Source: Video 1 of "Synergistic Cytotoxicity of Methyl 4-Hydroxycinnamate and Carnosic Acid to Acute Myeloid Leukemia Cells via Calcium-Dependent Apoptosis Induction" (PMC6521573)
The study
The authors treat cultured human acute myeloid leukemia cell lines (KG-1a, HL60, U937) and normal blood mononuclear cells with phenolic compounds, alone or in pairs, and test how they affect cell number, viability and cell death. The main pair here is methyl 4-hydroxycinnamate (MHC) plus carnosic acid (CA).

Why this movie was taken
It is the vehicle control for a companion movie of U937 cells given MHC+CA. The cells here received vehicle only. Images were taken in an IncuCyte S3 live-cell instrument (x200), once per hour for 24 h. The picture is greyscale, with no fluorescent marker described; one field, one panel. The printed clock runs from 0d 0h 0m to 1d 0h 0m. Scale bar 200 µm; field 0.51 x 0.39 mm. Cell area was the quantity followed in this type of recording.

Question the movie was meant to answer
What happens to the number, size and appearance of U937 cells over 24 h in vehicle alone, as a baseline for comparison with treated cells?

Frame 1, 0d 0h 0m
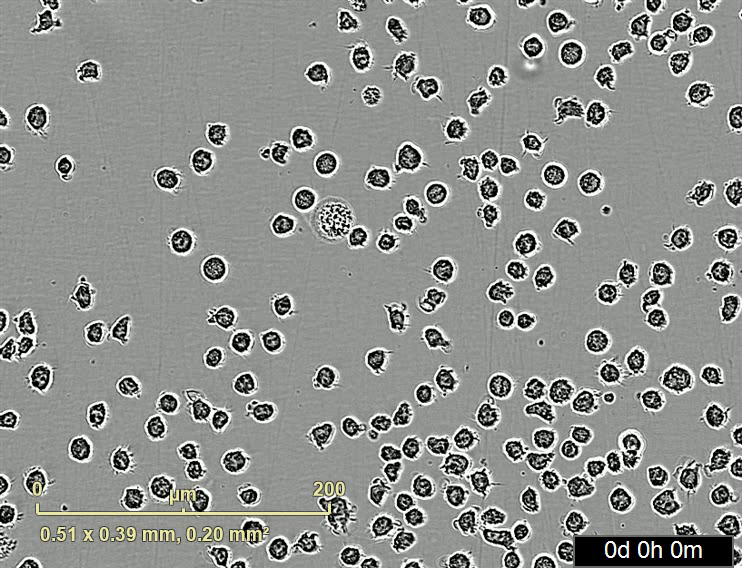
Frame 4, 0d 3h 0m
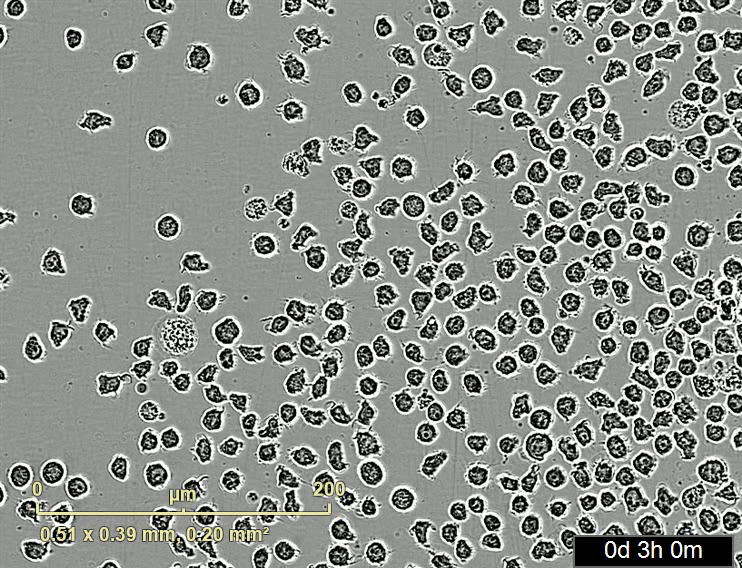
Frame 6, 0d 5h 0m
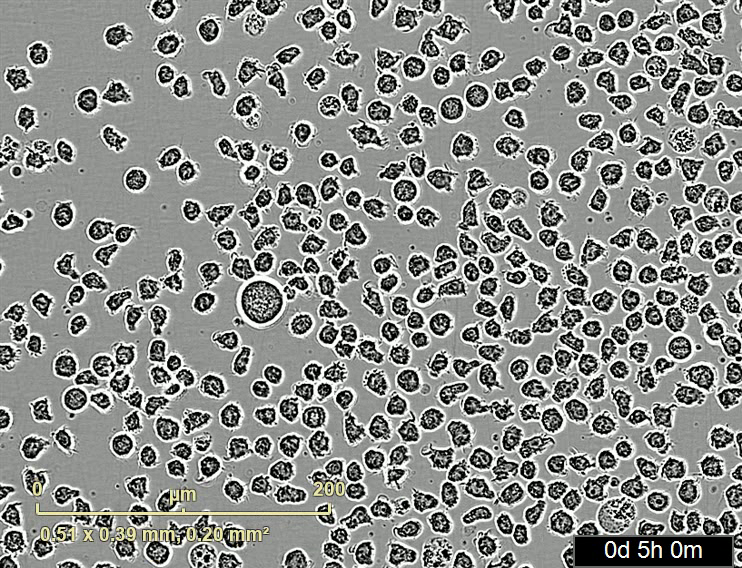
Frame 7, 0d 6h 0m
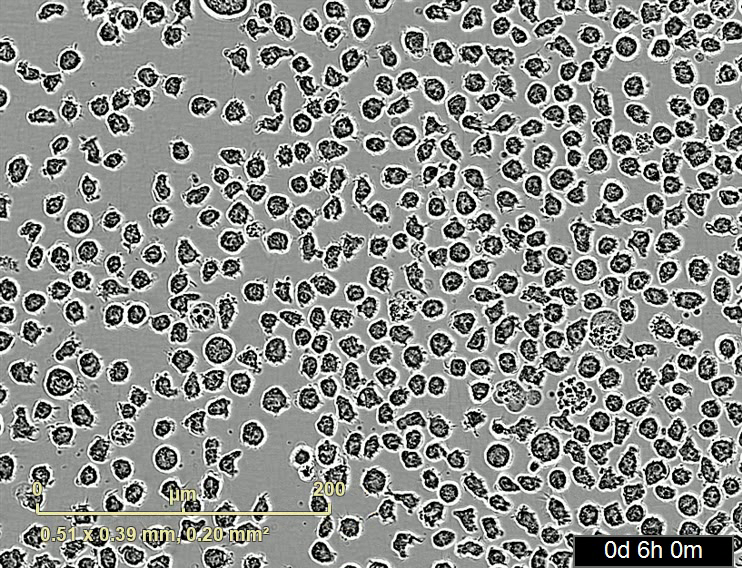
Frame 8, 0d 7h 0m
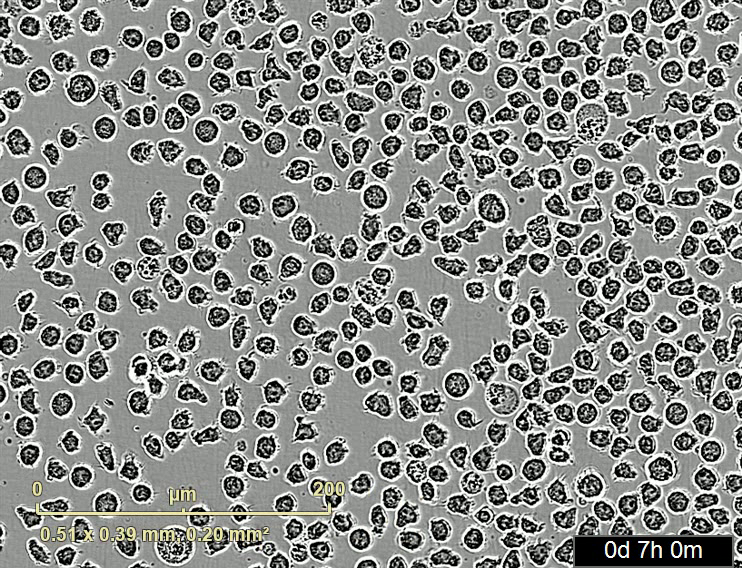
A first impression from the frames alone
A broad density front triples or nearly triples the local U937 count before division could contribute much. Seen: about 180 cells at 0 h become about 310 at 3 h and about 410 at 5 h, then stall near 450. A diagonal boundary between crowded and sparse regions advances across the view. Established: a one-to-two-day doubling time cannot give this. Inference: settling, convection or plate movement swept loose cells in, possibly helped by migration down the density gradient. Because cell number and area were the quantities of interest, a single-field baseline from this control would overstate growth. The earlier notes record that the companion MHC+CA field also fills (about 60 to over 400 objects), which suggests a cause shared by both wells rather than a drug or vehicle effect.

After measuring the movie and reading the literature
Loose leukemia cells drift into the camera's view
In the untreated control movie the number of leukemia cells in view rises about 2.5-fold in seven hours, too fast for cell division, most likely because loose cells move in from elsewhere in the well; the one drug-treated well also fills, even while cells there are dying.

U937 cells grow in suspension: most rest on the plastic without holding on to it. That is the key to this movie.

Two things first. The decisive test, a matching loss in neighbouring fields or a whole-well count, cannot be run, because only one field per well is published. And a search for one common direction of drift in the control found none. So arrival of cells is well supported; what moves them is inferred.

The control field holds about 215 cells at the start, 361 at 3 h, 474 at 5 h and 540 at 7 h, then rises slowly to 664 at 24 h. The first reader's shape is right but 'triples' is too strong: the rise is 2.2-fold by 5 h and about 2.5-fold by 7 h. The right side fills first, as a broad slope rather than a sharp front.

The camera did not wander to a denser spot. Plate scratches show a net shift of 20-30 um per axis over six hours, and the strip of plate seen in every frame goes from 157 to 395 cells, a 4.5 h doubling time. An assumed 24 h doubling would add about 30 of the 238 extra cells. The slow rise after 8 h could be division.

Cells are swapped continually. In all six intervals tested, hardly more cells than chance stay in place. One giant cell moved about 24, 24 and 96 um in three successive hours. A swollen dead cell keeps its place from 10 to 24 h while its neighbours change. In the treated well some intervals differ: 10-17% stay put in two of them.

That well fills from 65 to 566 objects, fragments included, while cells break up. Timing and pattern differ, so this is at most a shared kind of cause in two wells. In one interval its cells shift together by about 28 um, but only two of four quadrants agree.

Passive sideways transport is my best reading, about 75%. Settling clearly adds cells in the first hour of the treated well: nine blurred floating objects at 0 h, none later. In the control there is one at 0 h and none later, though little bare area is left to judge. Random crawling would need implausible motility; directed migration is untested.

The paper's full text does not mention this. It uses the images for the percentage of low-area cells in nine fields per well, and U937 counts come from trypan blue, so its conclusions are little affected. That suspension cells float out of the observed field is in print. This is an ordinary recording artefact and a warning not to read growth from one field.

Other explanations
Sedimentation from suspension as main cause: about 10%. For: 9 blurred objects in Video 2 at 0 h, when the count goes 65 to 120 in an hour; 1 in video 1 at 0 h. Against: none in the later frames tested, when most of the video 1 gain occurs, though the test is weak when little bare area is left; most cells settle in minutes in the shallow device of PMC6237340; a one-sided slope is not expected from settling alone. Resuspension between frames cannot be excluded.
Active migration down the density slope as main cause: about 10%. Spread that was purely random would need D of about 430-830 um2/min, which I judge too high for leukocytes (general knowledge, no paper opened for U937). Directed migration was not tested.
Division as main cause in hours 0-7: about 2%; it may explain the slow rise after 8 h.
Stage drift: about 1%; tested and excluded in hours 0-6.
Detection or focus error: about 2%; the rise is plain by eye.

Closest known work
Nearest: PMC6706139 (opened): suspension cells float freely so that the observation field is lost; agarose pads proposed. Same: unattached leukemia cells (Jurkat) displaced passively during imaging. Left over: only the numbers for this field (2.5-fold in 7 h) and the slope.
PMC6237340 (opened): fluid flow, convection and vessel movement make density uneven. Same causes; differs in using adherent cells at seeding.
PMC7349263 (opened): ALL cell motility by time-lapse; passages read do not address collective drift.
PMC9612557 (not opened, abstract): cells leaving a limited field, the reverse of this case.

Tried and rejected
Patch matching for a displacement field gave scattered arrows. The common-drift scan found no clear peak in video 1 and often picked values at the search edge; the pair-displacement map gave only weak near-zero or edge peaks there. So no current in video 1 is claimed. Registration limited to +/-12 px hit its limit and was redone wider; it fails after 6 h in video 1. A search for U937 doubling time gave no number, so 24 h is an assumption.

